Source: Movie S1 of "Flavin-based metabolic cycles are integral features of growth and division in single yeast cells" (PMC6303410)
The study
The authors grow unsynchronized budding yeast (Saccharomyces cerevisiae, CEN.PK background) in a microfluidic device that holds short single rows of cells in separate traps, and use time-lapse fluorescence microscopy to follow metabolic state in single cells and compare it with cell division.

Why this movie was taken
It is the basic recording of natural flavin fluorescence in cells in minimal yeast nitrogen base (YNB) medium with 1% glucose, with no drug; the 5 min frame interval matches the 1X YNB experiment. The signal (grey, left) comes from oxidized flavins; the reduced forms FADH2 and FMNH2 fluoresce negligibly here. Right: flavin fluorescence (A.U.) against time, with open circles, a cyan curve (probably smoothed) and dashed vertical lines. In the paper's figures such lines mark separation of mother and daughter nuclei; the movie does not label them. The plotted cell is not marked; the methods say the cell at the bottom of each trap was tracked. 60X objective, 30 °C. Printed clock 0 to 1095 min. Scale bar 5 µm.

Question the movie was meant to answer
How, if at all, does flavin fluorescence in a single cell change over time, and how does this relate to cell division?

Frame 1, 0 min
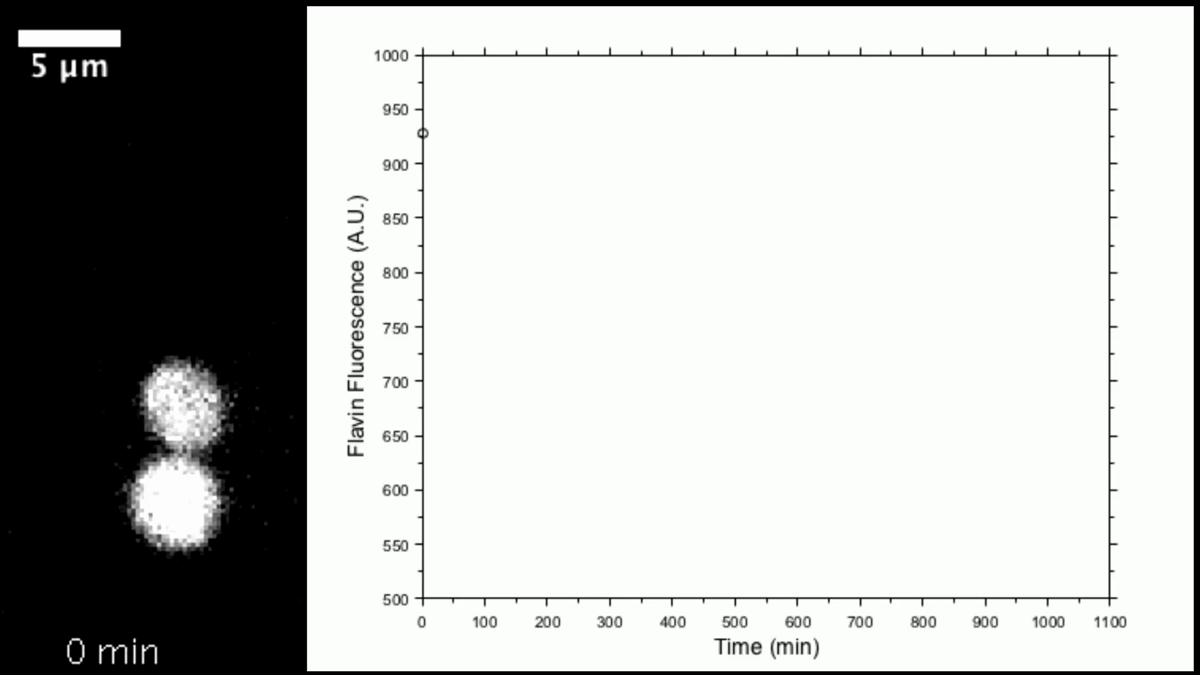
Two budding yeast cells sit end to end in the trap, each a few micrometres across, and their own flavins provide the contrast. FAD and FMN are cofactors of redox enzymes, many of them mitochondrial, such as lipoamide dehydrogenase, succinate dehydrogenase and the NADH dehydrogenases. They lose their fluorescence when they accept electrons from metabolism and regain it when they pass them on toward the respiratory chain. The signal therefore reports the balance between electron supply and removal, although total flavoprotein content also contributes. In 1% glucose, yeast mostly ferments, but flavoenzymes still turn over. Earlier work on synchronized, nutrient-limited cultures found metabolic oscillations linked to division; here, single unsynchronized cells can show whether such a rhythm exists without population synchrony, and whether it keeps step with budding and nuclear separation.

At the start, the lower cell holds more oxidized flavin per area than its slightly smaller neighbour, so the two already differ despite sharing the same medium. They may be mother and daughter, but contact alone cannot show whether they are still joined, and neither carries an obvious small bud. The first plotted value, about 930 units, probably belongs to the lower cell. One point cannot tell whether this is a peak, a steady level or a passing state after loading.

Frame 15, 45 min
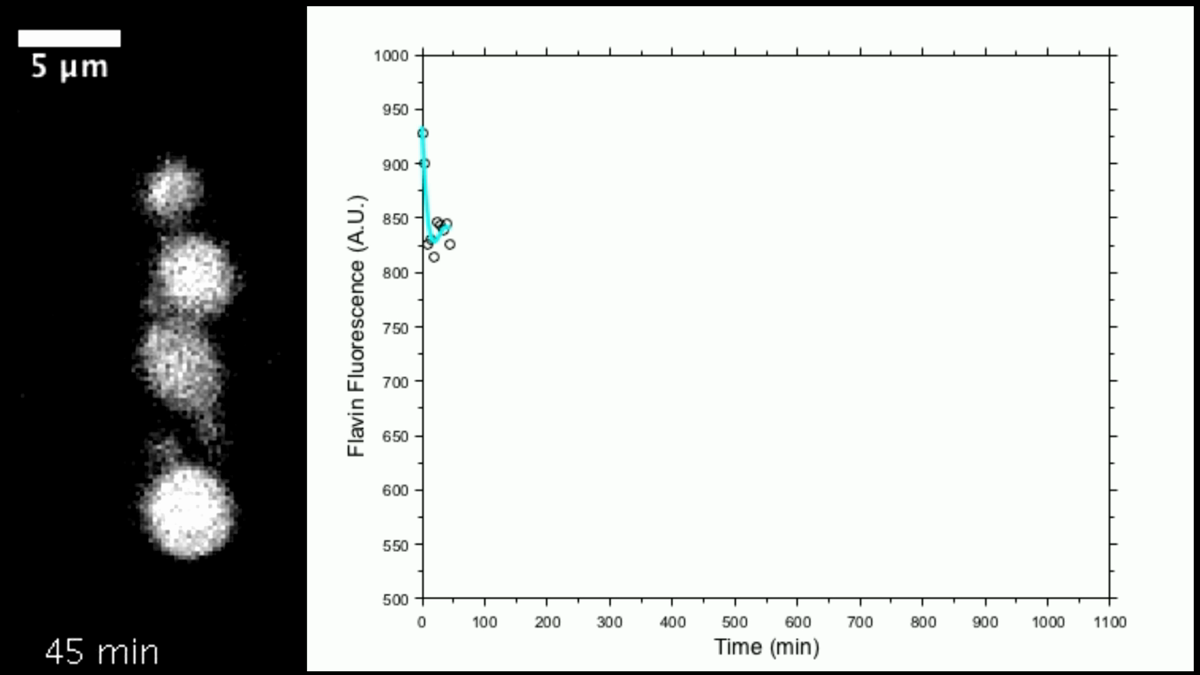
The lower cell, probably the plotted one, shifts quickly toward a lower flavin signal and then holds it: the trace drops from about 930 to 826 units within 10 min, then stays near 815-845. Its original neighbour dims over the same minutes, so the cause is probably shared. Both cells may be adjusting to fresh glucose, with flavoproteins becoming more reduced as electron supply outpaces removal; the fall is too quick for dilution by growth. Settling focus or illumination at the start could also contribute, while the levelling-off argues against steady bleaching. The later scatter is too small to call a rhythm.

Two more cells join the row by 10 min, already too large to be new buds, so they were probably carried in by flow. Growth shows instead as faint outgrowths: one on the upper original cell at 5 min, and others by 45 min in the widening gap above the lower cell. These are probably young buds, dim because they are thin, but their parentage is unclear. If one belongs to the lower cell, the flavin drop preceded its visible budding. No division line has appeared, so coupling remains untested.

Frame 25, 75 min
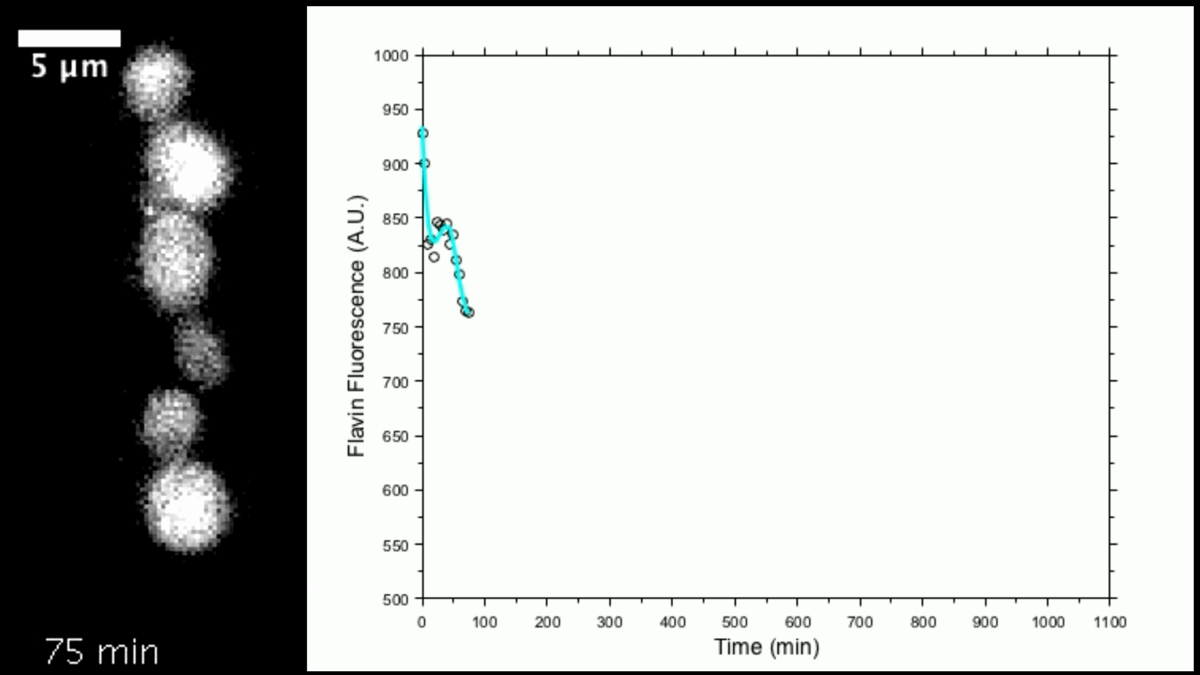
The lower cell is now in its budded phase, and its flavin signal falls again as the bud grows. The outgrowth above it has rounded into a bud well over half its mother's diameter, and the other has swollen from the adjacent original cell, so their parentage is now fairly clear. The two growing buds push the upper cells along the trap.

After the plateau, the trace falls from about 835 units at 50 min to 763 at 75 min, nearly flattening over the last 5-10 min. Flavoproteins may be becoming more reduced as biosynthesis and bud growth change electron flow. Alternatively, the mother may be losing flavoprotein to her bud: in budding yeast, Myo2 carries mitochondria along actin cables into the bud, and this bud's signal strengthens as it enlarges. Bleaching or a lamp change explains little, because the bright cell farther up the row brightens meanwhile. No division line has appeared, so this decline accompanies budding, before any marked nuclear separation.

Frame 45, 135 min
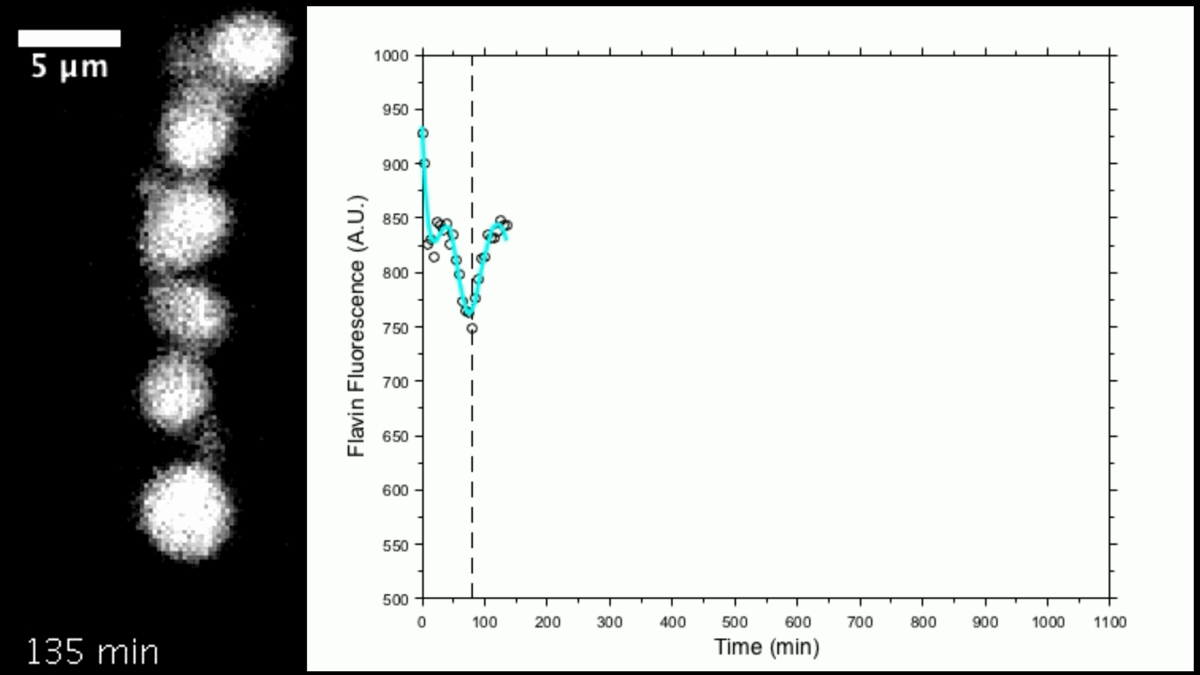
The mother cell's flavin pool turns around at its first division mark and becomes more fluorescent again. The trace reaches its low of about 749 units at 80 min, exactly at the first dashed line, then climbs to about 835 by 105 min and levels off near 830-850, its pre-budding plateau. If the line marks nuclear separation, the minimum falls in late mitosis and recovery spans mitotic exit and return to G1.

The rebound rules out bleaching as the main cause of the dip. Its speed suggests flavoproteins reoxidizing, probably because electron supply to them eases, though new flavoprotein could contribute. A rise in respiratory removal is less likely: modelling of other single yeast cells, supported by data, puts oxygen uptake high in the budded phase, with a return to fermentation toward mitotic exit (PMC9970877). The daughter brightens too, so recovery does not come at her expense; this weakens, but does not exclude, mitochondrial transfer as the cause of the earlier fall.

By 135 min a faint new bud sits between mother and daughter, probably the mother's next, since mothers usually rebud before daughters. It again appears on the high plateau. One dip aligned with one division is suggestive, not yet a rhythm.

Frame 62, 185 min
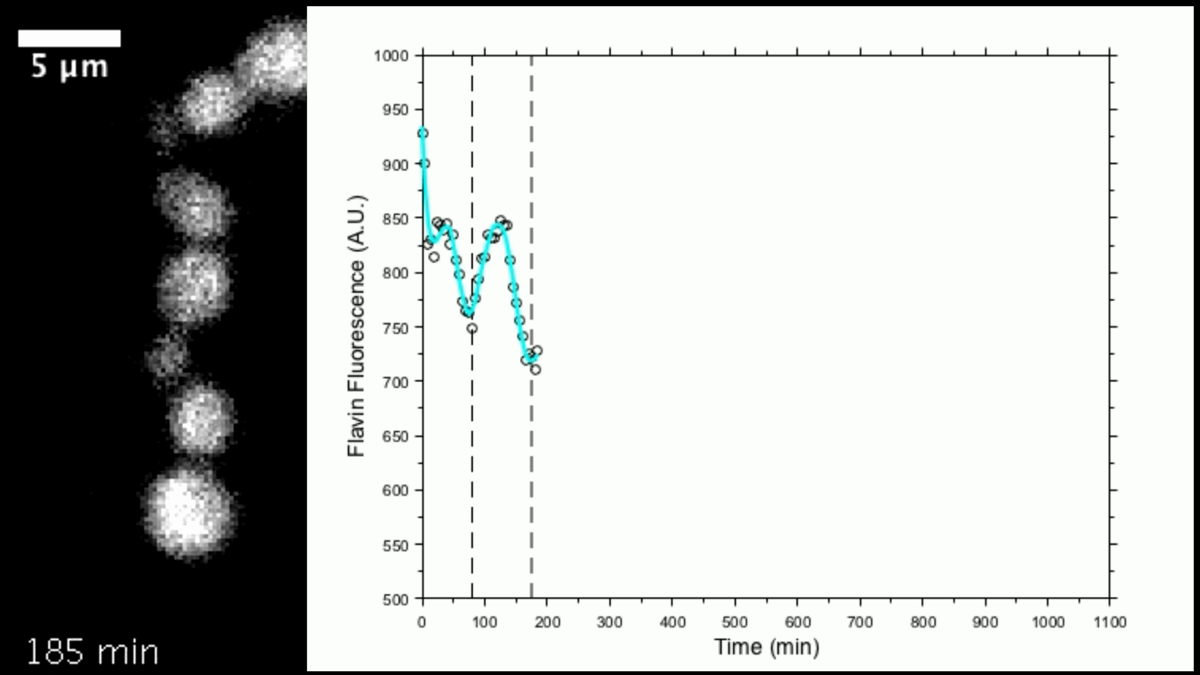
The mother cell repeats the sequence: its flavin pool falls as the second bud grows and bottoms out around a second division mark. From about 845 units at 135 min, about 10 min after the bud became faintly visible, the trace drops to about 720 by 165 min, then stays near 710-730 across the line at 175 min. The lines lie about 95 min apart, so a second dip in step with division makes a cell-cycle-linked rhythm more likely. Electron supply probably outpaces flavin reoxidation from budding to nuclear separation, although flavoprotein passing into the enlarging bud could contribute.

This trough is deeper than the first (about 749). Neighbouring cells also dim, so a shared medium, lamp or focus change may add to the fall, and recovery has yet to show.

The first daughter, now dimmer, puts out her own faint bud by 150-155 min, about 25 min after her mother's. That fits the extra growth daughters usually need in G1 before passing Start.

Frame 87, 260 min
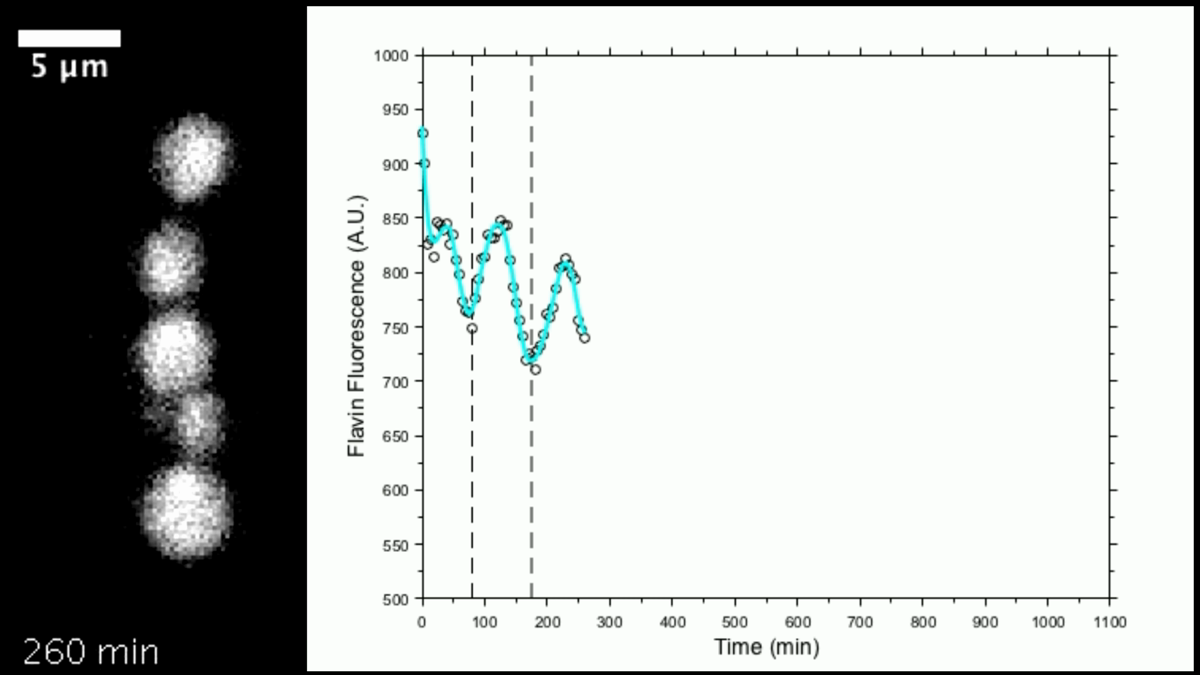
The mother cell completes its second rebound, then begins a third decline as she makes a new bud. Her flavin signal climbs from about 710-730 units at the second division mark to about 812 at 230 min, then falls to 740 by 260 min. Successive peaks are about 100 min apart, close to the 95 min between marks, so the flavin rhythm is probably tied to the division cycle. The new bud emerges beside her at about 225-235 min, right at the peak, and enlarges as the signal falls, so the budded phase again has the dimmer, probably more reduced, flavin pool. No third mark has appeared.

During this fall the first daughter brightens, perhaps after her own division, while the mother dims. Such opposite changes argue against a shared lamp or medium effect and for each cell running its own cycle. The second daughter also grew and brightened during the mother's rebound; a faint outgrowth beside her at 260 min may be her first bud. The uppermost cell left the row.

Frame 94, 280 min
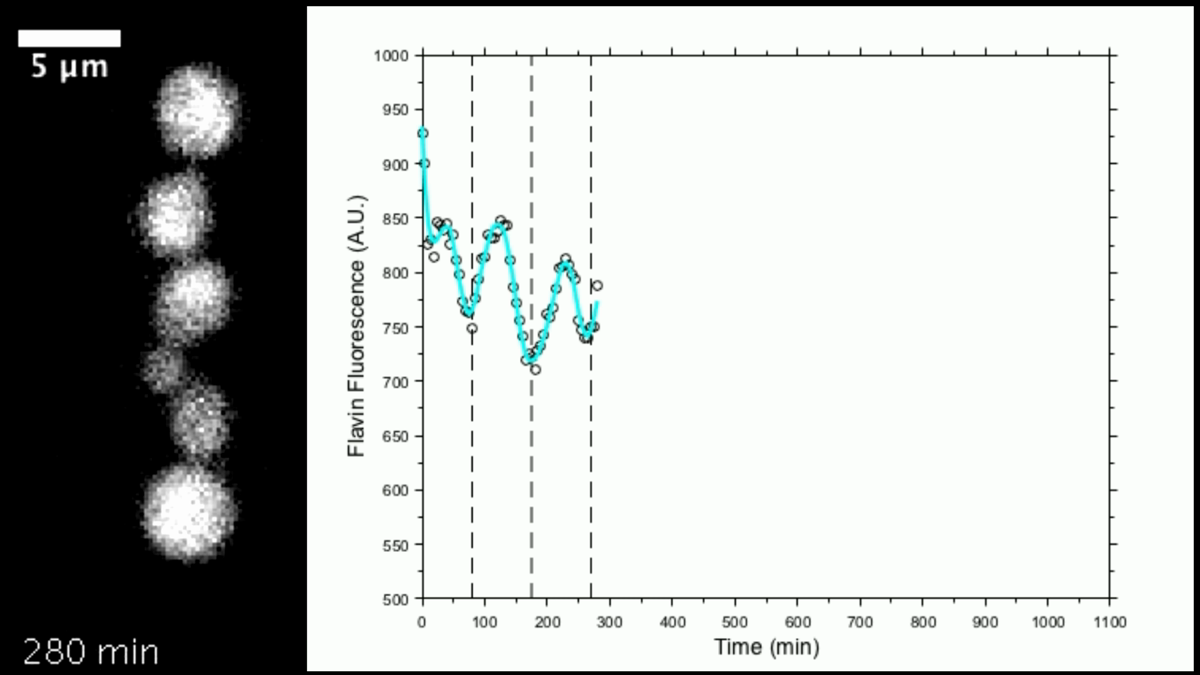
The mother cell reaches her third flavin low and turns upward around a third division mark, which repeats the cycle seen twice before. Her signal holds near 740 units at 260-265 min, edges to 750 by the mark at 270 min, then reaches about 788 at 280 min. The marks now lie at 80, 175 and 270 min, 95 min apart each time, so three lows aligned with three divisions make chance a poor explanation. Flavoproteins probably begin reoxidizing around nuclear separation, although the steep final rise rests on one point.

Her bud enlarges but stays dim, so this rebound is not yet shared between mother and bud. Unequal flavoprotein content could therefore still contribute.

The faint outgrowth beside the second daughter is now a distinct, rounded bud. She tapers toward it, which supports it being hers, and she dims somewhat as it grows while her mother recovers. That again suggests each cell follows its own division phase rather than a shared signal in the medium.

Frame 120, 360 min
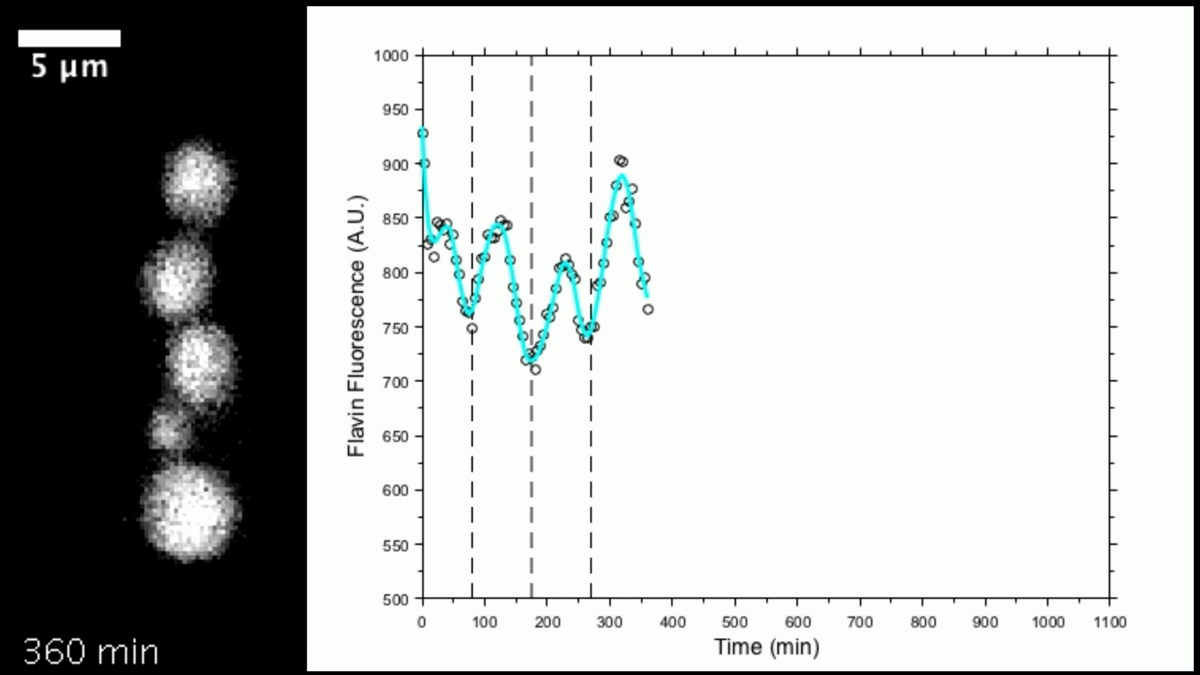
The mother cell carries her third rebound through to a full peak, then enters a fourth decline as she starts another bud. Her flavin pool becomes more fluorescent, probably by reoxidation, from about 788 units to just over 900 at 315-320 min, the highest peak since the start, then falls to 766 by 360 min. Peaks still lie about 90-105 min apart, so timing is steadier than amplitude. The extra height could be a more oxidized pool or added flavoprotein.

Her third daughter also brightens by 320 min, so the recovery is now shared, as in earlier cycles. The next bud first shows as a faint trace at 335-340 min, just as the steep fall begins, and is still only a small spot at 345 min, when the mother has already lost nearly 100 units. So small a bud could hardly have taken that much flavoprotein, which favours reduction beginning around bud emergence over transfer as the main cause.

The second daughter runs out of step: she dims as her bud enlarges and stays low from about 295 to 330 min, through the mother's peak, then brightens while the mother falls. No fourth mark has appeared yet.

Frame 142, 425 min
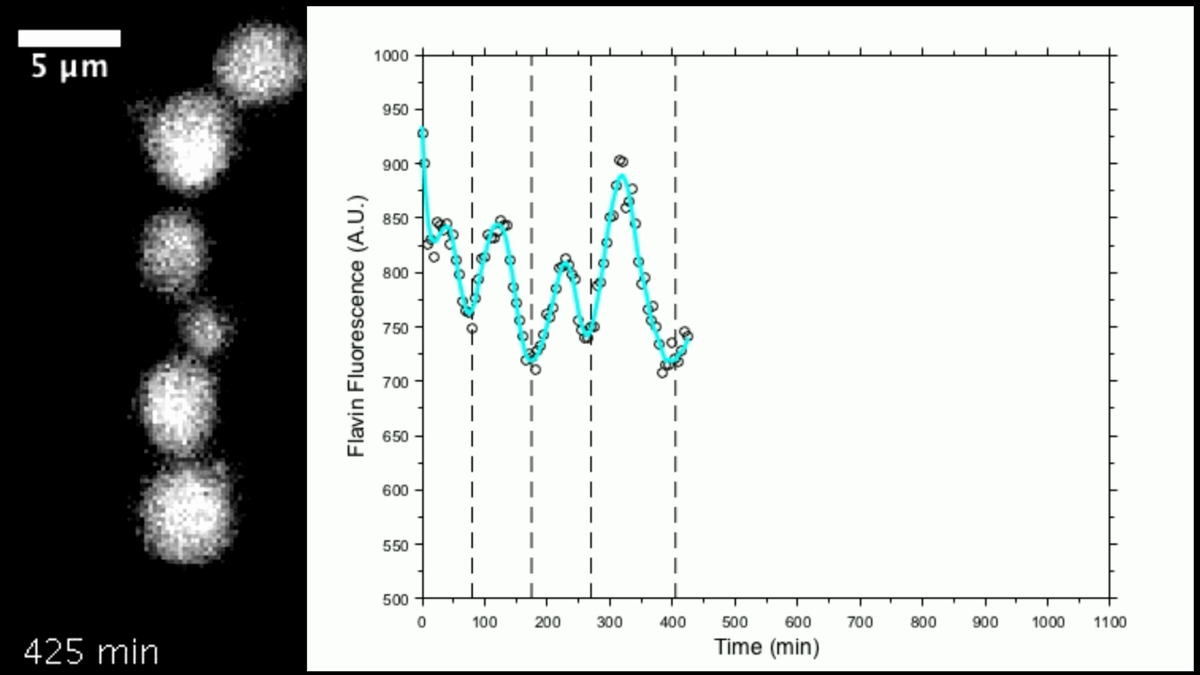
The mother cell reaches her fourth flavin low late, and her fourth division mark is late too. Her signal falls from 766 units at 360 min to about 708 at 385, then stays mostly near 715-735 through the mark at 405 min before edging up to about 740-745. This mark comes 135 min after the third, not 95, so the low has shifted with division. A fixed-period metabolic clock would not predict that; coupling between metabolism and the cell cycle would, whichever of them sets the pace. Her bud appeared later than before and took about 65 min rather than 45 to reach the mark. Why she slowed is not shown.

The fourth daughter enlarges and brightens during this trough, so flavoprotein transfer could still add to the fall. The third daughter puts out her first bud from about 370 min and dims by 425. Her neighbour farther along, the second daughter's own first daughter by her place in the row, grows and brightens steadily and carries a faint outgrowth, again a possible bud near a flavin peak.

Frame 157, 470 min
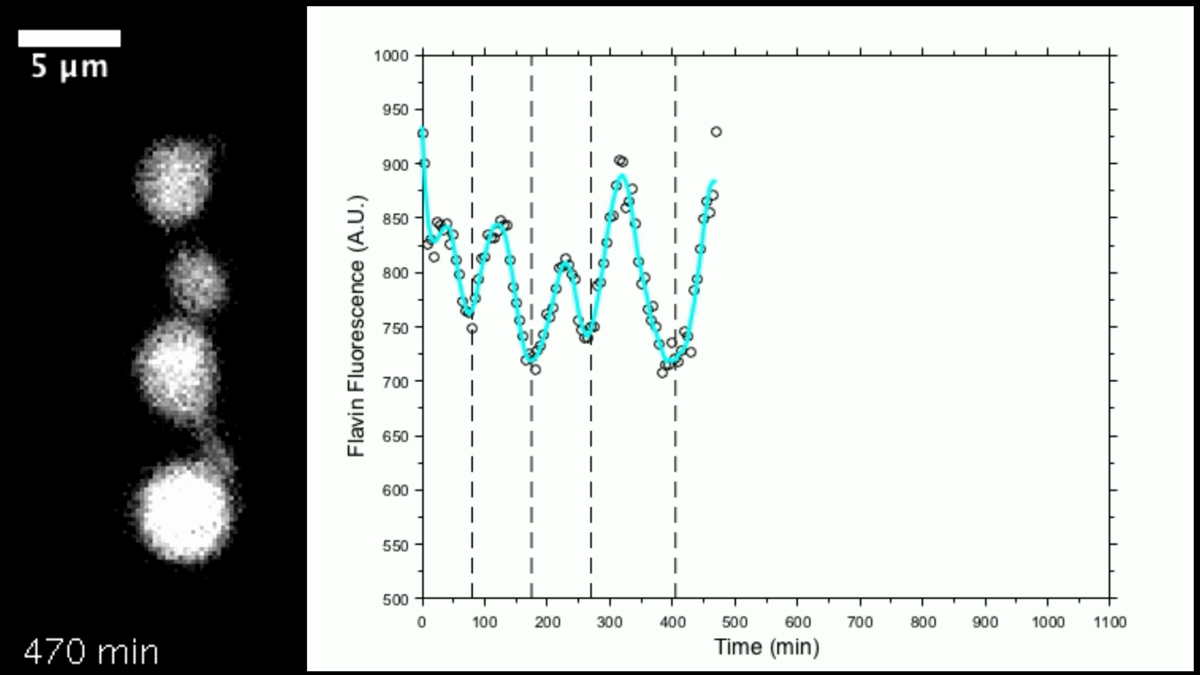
The mother cell leaves her prolonged low and shifts strongly back toward oxidized flavin. Her signal is still about 727 units at 430 min, then climbs to 865 by 455, slows, and reaches about 930 at 470, near her starting value. The steep recovery starts about 25-30 min after the fourth mark, later than before, so flavin reoxidation is not locked tightly to the marked event; it may instead follow a later step such as mitotic exit or G1 entry. Added flavoprotein could contribute to the height.

Through 465 min, the third daughter stays dim while her bud enlarges, again out of step with the mother. She brightens at 470 as the two cells beyond her disappear from the row, so a focus or flow disturbance may inflate the mother's last jump.

A faint outgrowth appears between the mother and fourth daughter from about 440 min and lengthens by 470. It is probably a new bud, but either cell could be its parent; if it is the mother's, budding began before her flavin peak.

